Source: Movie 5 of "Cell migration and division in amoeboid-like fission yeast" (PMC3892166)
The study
The authors weaken the cell wall of Schizosaccharomyces pombe and ask how this affects cell shape and behaviour. They use pck2Δ cells, lacking one of two protein kinase C homologues needed to make wall glucans. The wall is digested with enzyme and the cells recover in osmotically stabilised medium, but rebuild only a weak or partial wall ("RP-pck2Δ" cells).

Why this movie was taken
Other cells were filmed on agar pads under a cover slip, which could physically constrain them. Here RP-pck2Δ cells are in liquid medium, attached to the bottom of a lectin-coated glass-bottom dish. Single bright-field panel, no fluorescent marker, no printed clock or labels. One image every 10 min, about 5 h in total. Scale not given.

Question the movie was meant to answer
How do the shape and position of these cells behave over several hours in liquid, without an agar pad and cover slip?

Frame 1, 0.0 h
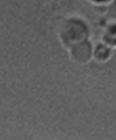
These fission yeast cells have lost the rod shape that a stiff wall normally holds, and they sit as a cluster of rounded bodies beside bare dish. In a wild-type cell, a shell of α- and β-glucans resists high turgor, while Cdc42, actin and microtubule-delivered landmarks confine wall synthesis and secretion to the tips, so the cell elongates at constant width. Pck2 acts downstream of Rho GTPases to promote glucan synthesis. Without it, cells recovering from wall digestion rebuild only a thin or patchy wall, and the osmotically supported medium keeps them from bursting.

The experiment asks what growth and internal pressure do to cell shape and position when that casing is weak and no agar or cover slip presses on the cells. Lectin holds them to the glass, probably at limited contact sites.

At the start, the most exposed body has two lobes: a larger one with uneven, granular contents, perhaps vacuoles or other organelles, and a smoother one joined to it at a shallow waist. This could be one cell bulging through a weak region of wall, an incompletely separated pair, or two touching cells; bright-field contrast alone cannot decide. A smaller round cell abuts the smoother lobe. Movement cannot be judged yet.

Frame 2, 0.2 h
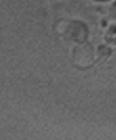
The cells keep their rounded, lobed arrangement over these ten minutes, so the weak casing is at least holding against internal pressure: no cell has visibly burst or regained a rod shape. The smoother lobe now has an outline reaching farther toward the bare dish, and a faint rounded margin appears on the outer side of the granular lobe. If real, these would be local bulges, where turgor probably stretches thin wall while secretion adds membrane and new wall material. However, the focal plane has changed, reversing contrast at the cell edges, and a different optical section through a sphere could produce much of this apparent enlargement, so growth is not yet established.

The waist between the lobes persists, still without showing whether their cytoplasm is continuous. The small neighbour and nearby bodies shift only slightly, too little to separate from drift, so lectin attachment appears to hold and cell displacement is not yet demonstrated.

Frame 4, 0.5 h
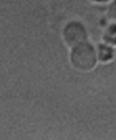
The two lobes now look more like parts of one cell whose volume is shifting into the smooth end. In the first ten minutes the smooth lobe joined the granular one through a broad neck with no visible partition. In the next ten it became wider and rounder while the granular lobe narrowed slightly. If the cytoplasm is continuous, turgor could be pushing contents through the neck into a region of weaker wall, with secretion supplying new membrane. A dark arc at the waist now leaves overlapping cells or a septum possible.

The focus is again close to that at 0.0 h, so growth can be judged. Since then the smooth lobe's far edge has advanced by about a third of the lobe's width and the lobe has become about a fifth wider, while the granular end has drawn in by roughly half that distance. Nearby bodies hardly moved, so expansion at one end is real and the reach seen at 0.2 h was not only defocus. The faint bulge suggested earlier beside the granular lobe did not persist and was probably out-of-focus contrast.

The small neighbour looks darker and coarser inside, perhaps from reorganised contents or focus. It stays beside the smooth lobe.

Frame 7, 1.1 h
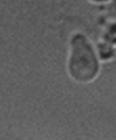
The two lobes now behave as one cell that is moving its contents forward, into the smooth end. The granular end shrinks steadily to a small blunt tail while the smooth end broadens and pushes into open dish, beyond the small neighbour it used to abut. The waist opens out and the cell becomes pear-shaped. This makes a septum or two touching cells, left open earlier, unlikely: cytoplasm is evidently continuous.

Both ends shift the same way by a similar distance while overall length hardly changes, and nearby cells stay almost in place, so this is neither drift nor simple tip growth. The cell is translocating. The front was blurred midway, so its exact pace is uncertain.

As the tail draws in, a faint arc is uncovered where the rounded end of the granular lobe had been, and it does not follow the tail. It is probably wall that the cell has left stuck to the dish. That favours turgor squeezing the contents out of an older, firmer casing through its weakest region, with polarised secretion adding membrane in front; endocytosis behind and actin may contribute.

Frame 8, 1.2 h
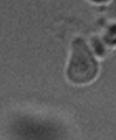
The cell keeps translocating, slowly, with its rear advancing at least as far as its front. The tail draws in while the broad front edges farther into open dish and leans slightly away from its neighbour; total length is unchanged or slightly shorter. A darker central region, perhaps nucleus or vacuoles, shifts forward too, so contents travel with the cell rather than only the outline stretching. Bodies behind it shift the same way by perhaps half as much, so part of this step is drift and the true advance is small. The faint arc where the granular end began stays behind as the gap to the tail widens, as expected of wall fixed to the dish. The rear therefore probably shortens mainly by pulling out of wall it leaves behind, with membrane retrieval helping to balance expansion in front.

The small neighbour moves against the drift, narrows and now sits along the tapering flank, perhaps because it deformed or pivoted into space the retreating tail freed. The blurred body newly present over bare dish is probably an unattached cell floating above the focal plane, not part of this cell's response.

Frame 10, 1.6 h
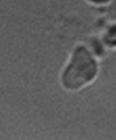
The cell is still translocating, and it is now turning: expansion narrows to one side of the broad front while the rest stops bulging. The front was evenly round; within ten minutes the side nearer the small neighbour flattens, then becomes slightly hollow, while the opposite corner pushes out as a blunt lobe. Probably secretion and wall yielding are concentrating at that corner, with firmer wall or less membrane delivery beside it. A uniformly soft front under turgor should stay round.

The tail retracts most in the first ten minutes and the front advances more in the second, so rear and front are coupled but not in step; total length barely changes. The neighbour stays put as the tail slides past it, and the slight sideways drift cannot explain the forward advance, so translocation is firmer than at 1.2 h. The faint arc at the cell's starting place still does not move, leaving a growing empty stretch behind the tail.

The curved boundary inside the front may be a vacuole or the nuclear edge. The blurred body has gone, as expected of a floating cell.

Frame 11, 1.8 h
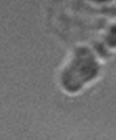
The cell is now shaping its leading corner into a narrower, blunt lobe more than it is moving forward. The flank beside this lobe stays flat to slightly hollow, as at 1.6 h, while the lobe's end becomes a more compact, rounded tip. The asymmetry has therefore lasted through another interval, which favours a sustained zone of growth or yielding wall over a passing bulge. Probably polarity machinery such as Cdc42 and actin is keeping secretion at that corner, while firmer wall holds the adjoining flank; neither is visible here.

Front and tail both shift only slightly, and the small neighbour shifts by a similar amount, so most of this displacement may be drift. Net translocation is unproven for this step. The tail looks blunter and the contents coarser and darker, but a focus change could cause both. The same focus change strengthens the mottling behind the cell. It includes the arc left where the granular end began, so part of it is probably the shed casing, although the wider mottling could be other material on the dish.

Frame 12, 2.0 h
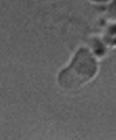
The cell is turning its leading lobe rather than travelling: the lobe swings away from the small neighbour, pushing sideways into open dish, while the tail stays almost in place. The lobe's outer side bulges and the flank behind it, nearly straight at 1.8 h, becomes a concave shoulder. The flank facing the neighbour fills out from slightly hollow to gently convex. That weakens my suggestion that firmer wall was holding this flank; the site of yielding or secretion has probably shifted, so polarity persists but is not locked to one spot.

A coarser, darker mass stays in the broad middle of the cell, leaving the lobe paler and smoother. Organelles may be lagging behind cytoplasm entering the lobe, or the lobe may contain a vacuole; no septum is evident. The front margin is faint because focus changed, so its apparent slight retreat is unreliable. Nearby bodies barely shift, so drift alone cannot explain this opposed reshaping of the two flanks.

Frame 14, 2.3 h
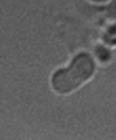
The cell is travelling again, feeding its contents into the sideways lobe while its rear draws in. The lobe pushes farther into open dish and the tail retracts in both ten-minute steps. Nearby cells drift slightly in the lobe's direction in the first step, but too little to explain its advance or the tail's retreat. The lobe is now nearly as wide as the rear, making the cell a short, bent sausage with an indented shoulder on one side and a nearly straight flank opposite.

Turgor alone would tend to round a uniformly soft cell, so the persistent indentation suggests a band of stiffer wall or local adhesion, with secretion and yielding probably concentrated beyond it. The rounded granular region was distinct midway, then blended into more even contents. Organelles may be following into the lobe, but sharper focus could contribute; no septum is visible.

In the second step the small neighbour shifts away and looks rounder, opening a clear gap. Continued translocation therefore does not need contact with it.

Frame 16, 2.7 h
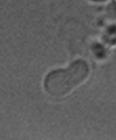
The cell is moving its volume past a nearly stationary constriction. The leading lobe pushes farther into open dish and becomes the larger end, while the tail narrows and retracts, faster in the second ten minutes. Overall length changes little. Nearby fixed-looking bodies barely shift, and the small neighbour moves the opposite way to the tail, so drift cannot explain this advance.

The indented shoulder holds its place relative to the dish as the cell slides by. This strengthens the idea of a stiffer wall band or local adhesion, perhaps an anchored collar that contents squeeze through. The opposite flank also becomes faintly concave, hinting at a true neck. Turgor probably expands weak wall beyond it, with secretion supplying membrane there and retrieval or recoil shrinking the rear.

No septum is evident. The front's lower margin has blurred with a focus change, so its exact enlargement is uncertain. A faint edge now shows behind the retracting tail, on the shoulder's side, where the cell's own flank lay earlier; with a speck on the tail's other side, it probably belongs to wall being shed, continuing toward the older arc.

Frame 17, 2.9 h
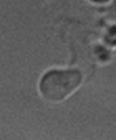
The cell has pulled most of its rear through the constriction and is becoming one compact pear-shaped body. The tail retracts roughly twice as far as the front advances, so the cell shortens while its leading half broadens. The indented shoulder opens into an almost straight flank. Nearby bodies shift slightly, but not in the direction of travel, so drift cannot explain the retraction.

The faint edge seen behind the tail at 2.7 h is now longer, rising from the former shoulder, and a second line lies beyond the opposite flank, where I noted a speck. Both bound the space the tail has just left. They probably outline an empty wall remnant that continues the arc left at the starting place, with the shoulder marking its mouth. This strengthens escape from anchored wall over membrane retrieval or wall recoil as the main reason the rear shortens. Turgor probably drives the contents out, and rounding outside relaxes the bend; new wall or membrane at the front may still contribute. The dark internal spot could be an organelle, and no septum is visible.

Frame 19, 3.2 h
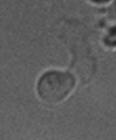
The cell keeps withdrawing from its old wall and rounds into a short ovoid. Its rear draws in about twice as far as its front advances, while the background bodies that remain stay nearly fixed, so this is not drift. The leading half stays rounded, as expected if turgor expands a weak, fairly uniform wall.

The space behind the cell now shows a bent, open sleeve: one edge joins the cell at the old shoulder, and the other bows outward on the far side. These edges lie where the cell's own flanks were from 1.2 to 2.3 h, and the bowed part crosses dish that was empty at the start. Behind them the arc left by the granular end still marks where the cell began. I should therefore widen the 2.9 h idea of escape from one casing: the cell probably built thin wall around its first protrusion, left that anchored to lectin too, and is now pulling its contents out into a second one.

A granular, rounded structure, perhaps nucleus or vacuole, becomes visible midway, then looks less distinct. The small neighbour narrows, then vanishes within ten minutes, probably by detachment, although lysis is possible. The cell's form does not depend on it.

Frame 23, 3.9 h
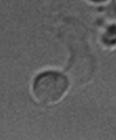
The cell keeps pulling out of its sleeve, and its rear draws in steadily, advancing about twice as far as the front. It becomes a shorter, almost round ovoid. Background bodies and sleeve shift slightly together, mainly in the last ten minutes, too little to account for the rear's retraction.

More of the sleeve is uncovered as the cell leaves, but the sleeve itself does not move over the dish. Its inner edge can now be followed down to the spot where the shoulder sat at 2.7 h, and the opposite edge runs farther toward the cell's flank. This supports the 3.2 h idea of wall made around an advancing protrusion and left anchored, and it favours the shoulder as a fixed constriction, the mouth of the sleeve, through which the contents passed. Glucan synthases in the membrane probably supply wall to each new protrusion while turgor expands the front.

A dark arc appears outside one side of the front, then gives way to a gap in the bright margin. This may mark thin, bulging wall, but focus could explain it; no contents visibly escape.

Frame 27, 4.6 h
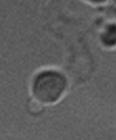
The cell has almost stopped translocating and is instead herniating through a weak spot in its front. The gap in the margin at 3.9 h, which I could not separate from focus, now looks like a real weak site. The margin beside it bulges slightly, then forms a small knob, and over the next two ten-minute steps becomes a round bleb on a narrow neck. Turgor is probably pushing membrane and cytoplasm through a local wall defect, while firmer wall around it sets the neck. The bleb is pale and smooth, suggesting that large organelles stay behind.

The main body becomes slightly smaller and rounder, as expected if it supplies the bleb, but a late focus change makes its volume uncertain. That change could also explain why the sleeve's inner edge fades at its junction with the cell, and why a margin now seems to cross the bleb's base. The bleb may be the start of another extrusion, or a fragile prelude to lysis; the body has not collapsed.

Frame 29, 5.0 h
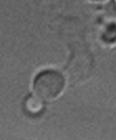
The bleb survives and rounds into a nearly spherical bulb on a neck, but its width hardly increases, so the rapid extrusion seen up to 4.6 h has slowed. It projects slightly farther beyond the main body, mostly in the last ten minutes. New membrane and wall may be reinforcing it, or the driving pressure may have fallen; bright-field cannot distinguish these. The body remains rounded, perhaps slightly smaller, with no visible collapse.

The margin that crossed the bleb's base at 4.6 h fades, leaving an apparently open junction, which favours continuous cytoplasm over a septum. Opposite edge contrast suggests that bleb and body lie at different heights, so the bleb's brightness and the body's paler contents need not reflect changed composition.

The sleeve's inner edge again reaches the cell, so its earlier fading was probably a focus effect. Body and bleb shift only with the background. Net travel has paused, but the anchored sleeve shows that neither agar nor a cover slip was needed for this cell to extrude itself and move.

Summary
Fission yeast normally grows as a rod because a glucan wall resists turgor and polarity proteins confine wall synthesis to the tips. With its wall digested and only weakly rebuilt without Pck2, this cell loses its rod shape and crawls out of its own wall in successive protrusions. At 0.0 h it has two lobes; the smooth one is clearly expanding by 0.5 h, and by 1.1 h most contents have moved into it, making a pear. A faint arc is left where the granular end began. The cell then bends toward one side at 1.6–2.0 h, forms a second protrusion, and passes its volume through a shoulder that stays fixed to the dish. By 2.7–3.2 h wall-like edges show behind it as a bent, open sleeve that follows its earlier outline. The cell rounds up by 3.9 h, then pushes out a bleb by 4.6 h, perhaps a third protrusion, which persists without collapse at 5.0 h. Turgor probably drives extrusion through weak wall, while secretion supplies the front; neither was measured.

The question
In liquid, without agar or a cover slip, this cell keeps changing shape and travels. Its body moves roughly one and a half body diameters from its starting place, while most nearby bodies drift only slightly (compare 0.0, 1.2, 2.0, 3.2 and 5.0 h). It goes from two-lobed to pear, bent sausage, ovoid, then a nearly round body with a bleb. The arc from 1.1 h and the sleeve at 3.2 and 5.0 h support extrusion from wall left on the dish. Movement therefore does not require confinement. An RP-pck2Δ cell filmed on an agar pad in the same study also advances by repeated protrusions and leaves a faint trail, so the behaviour looks similar in kind. The movie answers clearly for this one cell but only partly for the population: no wall stain or other travelling cell is shown, and lectin attachment may itself contribute.

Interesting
First, the trail records the cell's past shapes: an arc at its original rear, then a sleeve along the flanks it had at about 1.2–2.3 h, partly over dish that was empty at the start. The cell probably makes wall around each protrusion and abandons it, rather than leaving one old casing. I am fairly sure of the match, moderately sure of the cause. Pulse-labelling wall with lectin, followed by a glucan stain, would separate old from new.

Second, the front turns at 1.6–2.0 h and its flanks exchange curvature. The polarity site may wander, or the weakest wall may simply change place. Confidence is low to moderate. Imaging active Cdc42 and glucan synthase, with actin or secretion inhibitors, could distinguish these.

Third, the body's outline shrinks by about an eighth between 2.7 and 3.9 h, before the bleb appears. Rounding from a sausage to a near-sphere at constant volume would account for that, so no loss of volume need be assumed. The narrow-necked bleb could be a new extrusion or a failing wall; another RP-pck2Δ cell in this study starts its protrusion as a similar pale, smooth bleb that granular contents later enter. Confidence is low to moderate. Three-dimensional membrane imaging, osmotic shifts and longer filming would test this.

